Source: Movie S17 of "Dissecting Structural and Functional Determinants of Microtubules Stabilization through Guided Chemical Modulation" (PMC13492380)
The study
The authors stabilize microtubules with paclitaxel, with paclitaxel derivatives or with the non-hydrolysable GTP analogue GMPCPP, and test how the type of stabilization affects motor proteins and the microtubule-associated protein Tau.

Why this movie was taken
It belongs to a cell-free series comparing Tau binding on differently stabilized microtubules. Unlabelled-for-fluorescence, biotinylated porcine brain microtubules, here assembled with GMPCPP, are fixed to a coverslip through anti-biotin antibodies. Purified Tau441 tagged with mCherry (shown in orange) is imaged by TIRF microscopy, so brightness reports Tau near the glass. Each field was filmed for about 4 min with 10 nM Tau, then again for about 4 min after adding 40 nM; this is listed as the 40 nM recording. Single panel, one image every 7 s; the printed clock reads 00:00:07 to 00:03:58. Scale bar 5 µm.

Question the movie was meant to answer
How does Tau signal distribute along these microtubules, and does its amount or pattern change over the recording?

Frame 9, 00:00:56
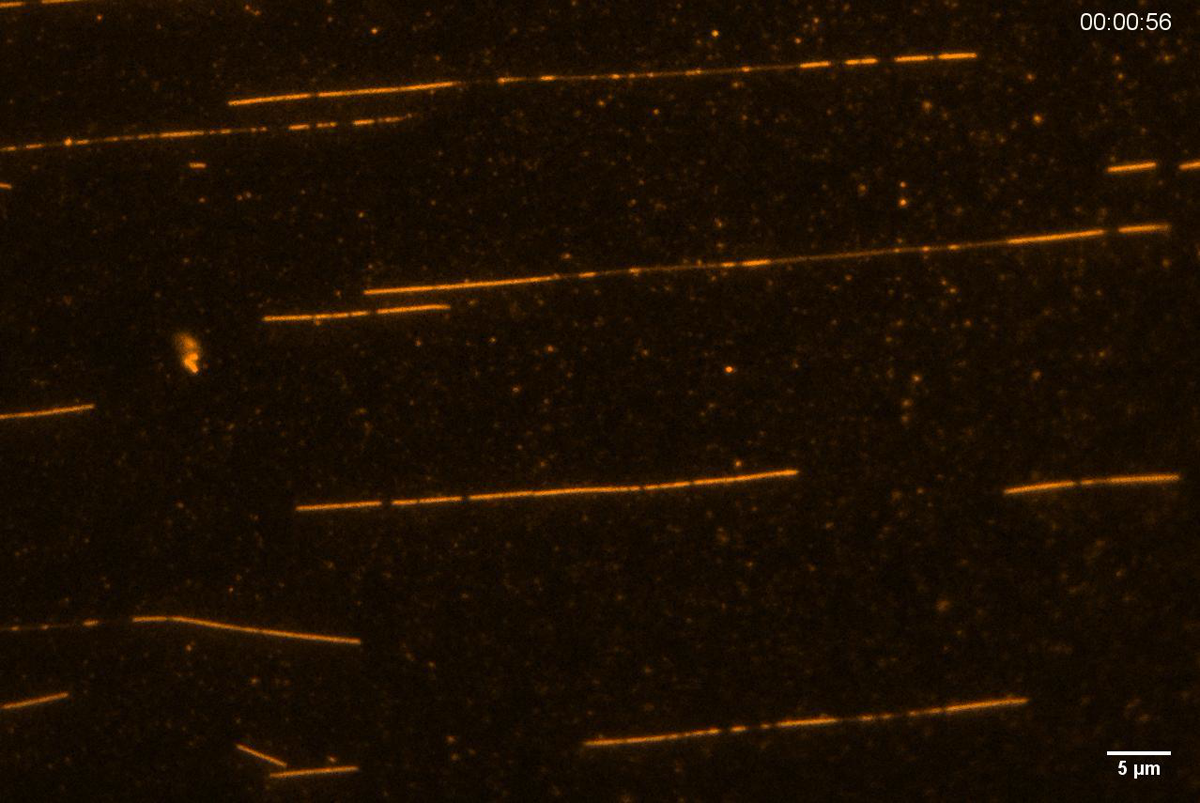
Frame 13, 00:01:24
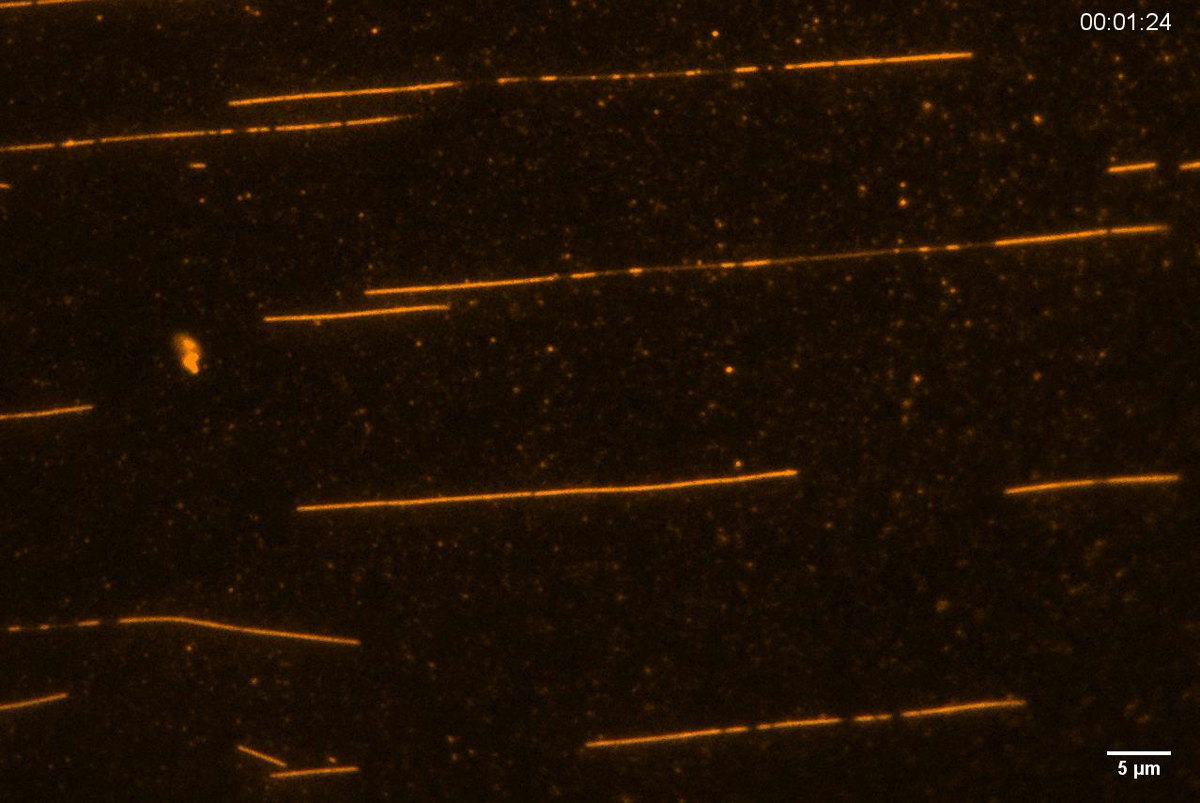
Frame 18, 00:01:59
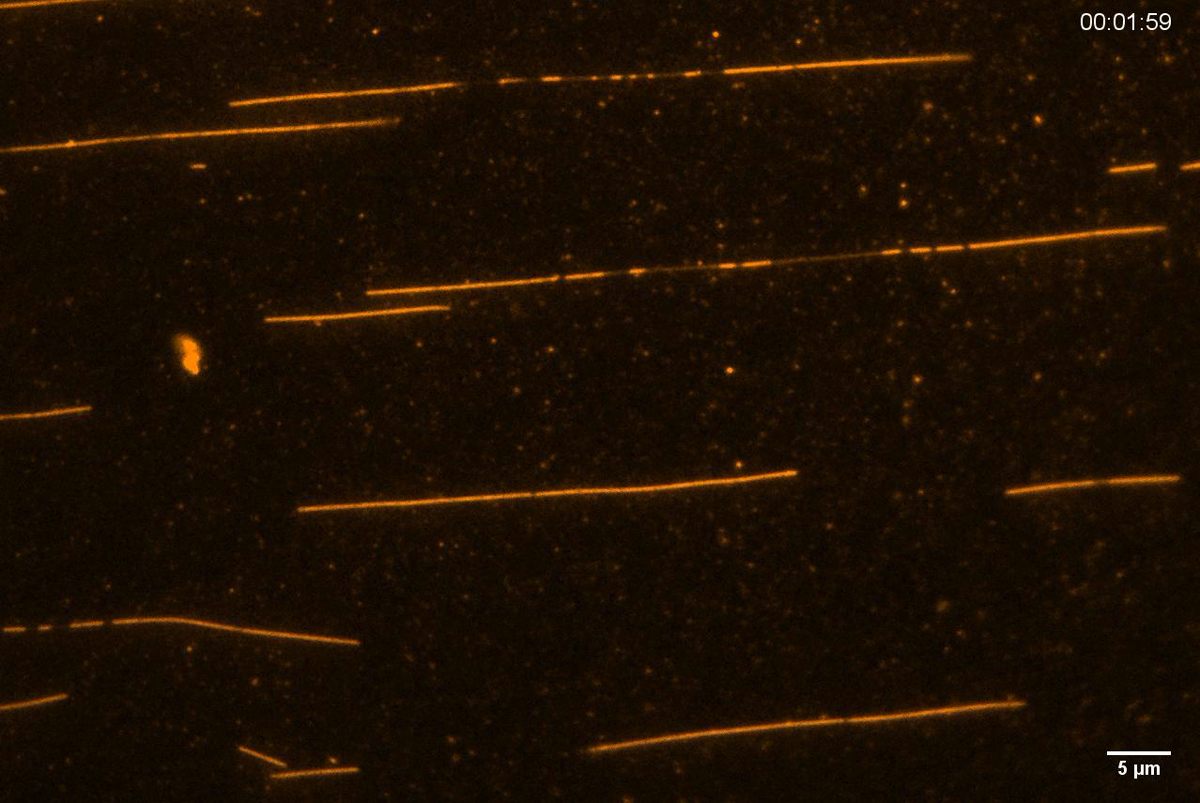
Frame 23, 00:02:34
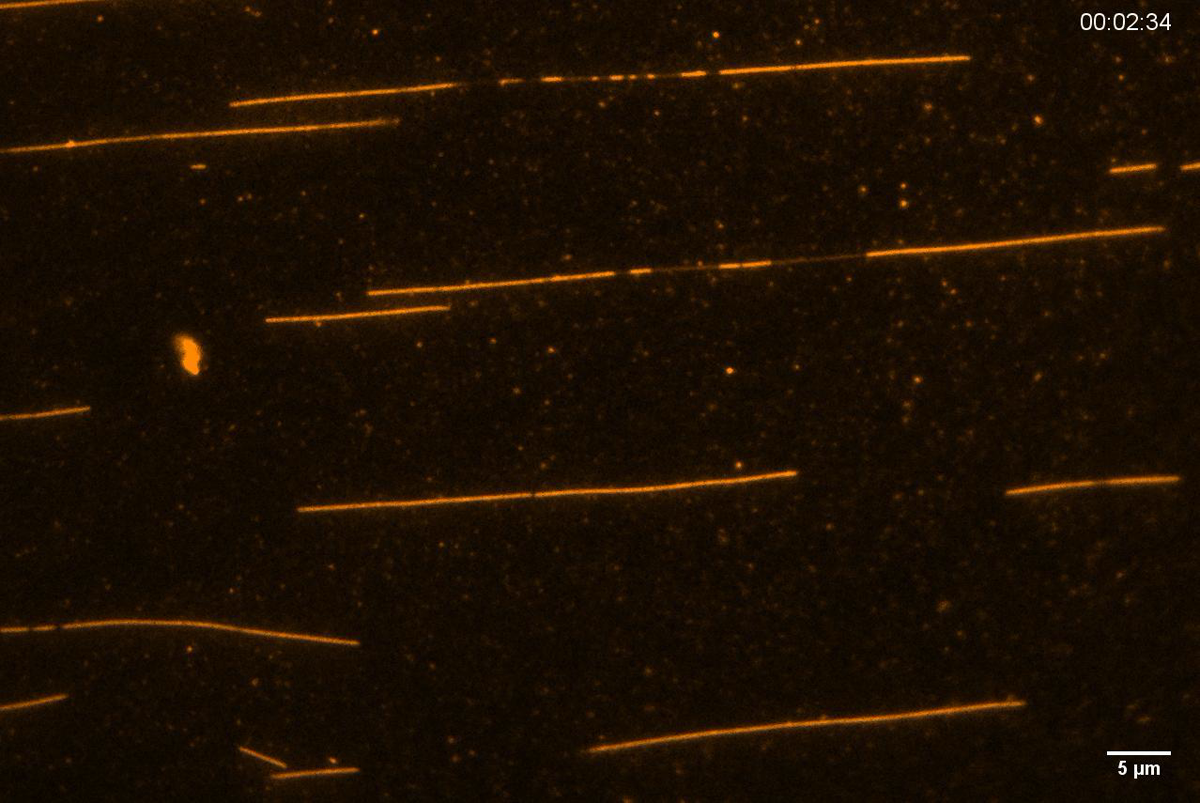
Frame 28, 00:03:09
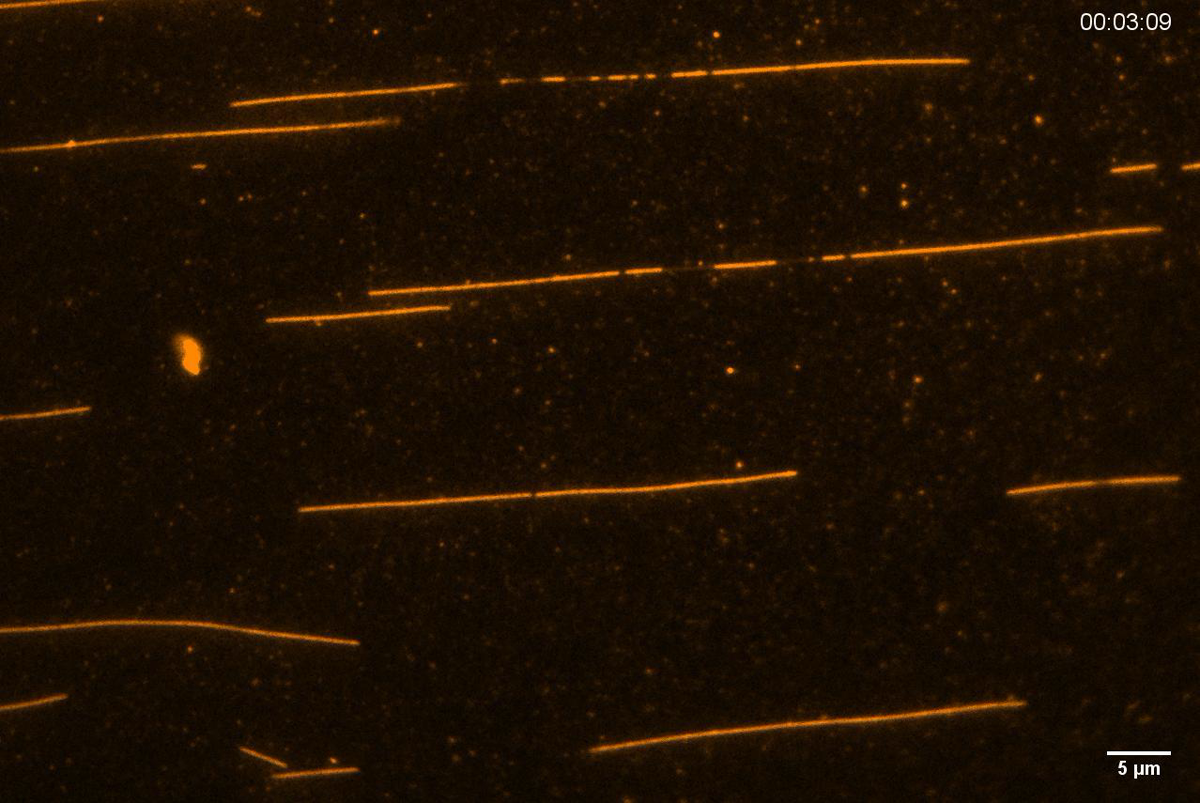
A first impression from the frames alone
A slit opens and keeps deepening inside lattice that was already evenly coated with Tau. Seen: the site was evenly coated at 42 s, showed a notch by 1:24, and deepened until it held about a third of its flanks' signal, although neighbouring gaps on the same filament closed. This is the opposite of gap filling. It is not a site that never bound Tau. Inference: compaction of the coated segments on either side may stretch, damage or break the lattice between them. Selective loss of Tau at a defect is an alternative. If it is breakage, a protein thought to protect microtubules would be damaging one held at fixed points.

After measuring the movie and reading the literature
A gap opens inside a Tau-coated microtubule
On 1 of 8 microtubules scanned in this field, a spot already coated with Tau lost its coat and became a gap about 0.7 micrometres wide over two consecutive recordings; whether the microtubule itself broke there was not tested, and the movie's GMPCPP label is probably wrong.

Untested first: these files hold no tubulin image, so they cannot show whether the microtubule broke; the opening phase (frames 9-12) could not be tracked; and no source figure could be viewed.

What is seen is one event, on 1 of 8 filaments scanned. On the middle filament Tau lands as islands that spread and fuse within about 90 s. The site was itself an early island and was level with its flanks at 42 s (0.96). It then dims: 0.61 at 1:24, 0.37 at 2:13, 0.24 at 3:58, while flanks hold and neighbouring gaps close. Ninety-two control sites stay at or above 0.87. So coat was lost from a coated place, as the first reader said.

The listed label is probably wrong. The next file, si_021, is the same field already coated, so this is the first, 10 nM recording. Two files listed as Tau movies are cell movies. Alphabetical ordering explains this and points to compound 1a. The paper says GMPCPP microtubules bind Tau diffusely, unlike this field. If 1a is right, the lattice is one the paper calls compact, which weakens the compaction premise.

In si_021 the gap persists and widens to 0.7 um, floor 0.04. That does not prove missing lattice: ordinary gaps on this filament briefly read near zero and then filled, and a dark stretch on another filament reads 0.03.

Was it torn? Filaments shorten during coating, 1.2% here and about 2-2.6% in four others, yet none of those four tore. After frame 13 texture on either side separates by only 0.2-0.3 px while the gap widens by several. That meets the reader's own refuting condition for the later phase: widening is loss at the edges. Outer ends recede by a comparable few pixels, within an error of about 1 px from residual shift, so likeness to free ends is only suggestive. An 11% brightness step hints at a junction but is ordinary in frames 8-12.

I put a pre-existing weak point that opens and erodes at 40%, Tau loss on intact lattice at 35%, and a compaction tear as main cause at 12%. None of 14 other filaments (7 here, 7 in si_022) repeated it. The nearest opened paper describes fissures in envelopes disassembled by Cdk5 (PMC13128492); what is left as new is a single gap opening without such treatment. Methods state that interference-reflection images were recorded alternately with Tau, so the authors' own data could settle whether tubulin is missing.

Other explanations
1. Local Tau-envelope loss on intact lattice, about 35%. For: the first reader's own refuter, constant flank separation, is met after frame 13; fissures occur in disassembling envelopes (PMC13128492). Against: the rest of the coat stays and other gaps fill while this one empties.
2. Lattice torn by compaction of flanks held at fixed points (first reader), about 12%. For: length falls 501.9 to 495.9 px, 1.2%, from frame 7; short, right, long and top fall about 2-2.6%. Against: late widening without separation; 0 of those 4 other shortening filaments tore; the decisive early window (frames 9-12) could not be measured; anchor points are unseen. End-based lengths depend on Tau at the tips, and end detection failed on 'lower' (it appears to lengthen) and may be imperfect on 'long'.
3. Photodamage, about 6%. For: repeated illumination. Against: 1 of 8 filaments under the same light, within a minute.
4. Two abutting or overlapping microtubules parting, about 6%. For: brightness step. Against: no flank separation after frame 13; y alignment within 0.2 px from frame 11.
5. Drift, focus, bleaching, scaling: about 1%; excluded by checks.

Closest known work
Nearest opened: PMC13128492 (passages read). Tau envelopes disassemble from their edges with occasional internal fissures after active Cdk5 is added; GMPCPP microtubules prevent envelopes. Same: a gap inside an envelope. What is left as new: one gap opening with no kinase or Tau removal, while neighbouring gaps fill.
PMC8713758 (passages read): taxane-type agents create lasting defects at protofilament-number switches. Same: a candidate weak site. Differs: no Tau coat, no opening gap.
PMC9613621 and PMC6748660 (the main envelope and compaction papers) could not be opened, so a report of such gaps there is not excluded. PMC7611741 and PMC7280784: openings only; lattice damage and repair, not caused by Tau.

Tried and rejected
- Drift, focus, bleaching, scaling: rejected.
- 'Site never bound Tau': rejected.
- Flanks pulled apart as the source of late widening: measured, not supported. Early phase: measurement failed.
- Recurrence: the scan finds the known slit (0.98 to 0.07) and no comparable one on 7 other filaments or 7 in si_022 (similar criteria). It tests only sites with coated flanks.
- Argument dropped on review: comparing the slit floor (0.04) with uncoated lattice (0.22-0.31). The latter is a maximum projection and reads high, and another dark stretch gave 0.03, so it does not show missing lattice.
- First si_022 scan crashed, rerun in a check.
- Searches for Tau-caused breakage: no match found.
- Could not run: tubulin or interference-reflection check (not in the files), figure viewing, further movies (limit reached).

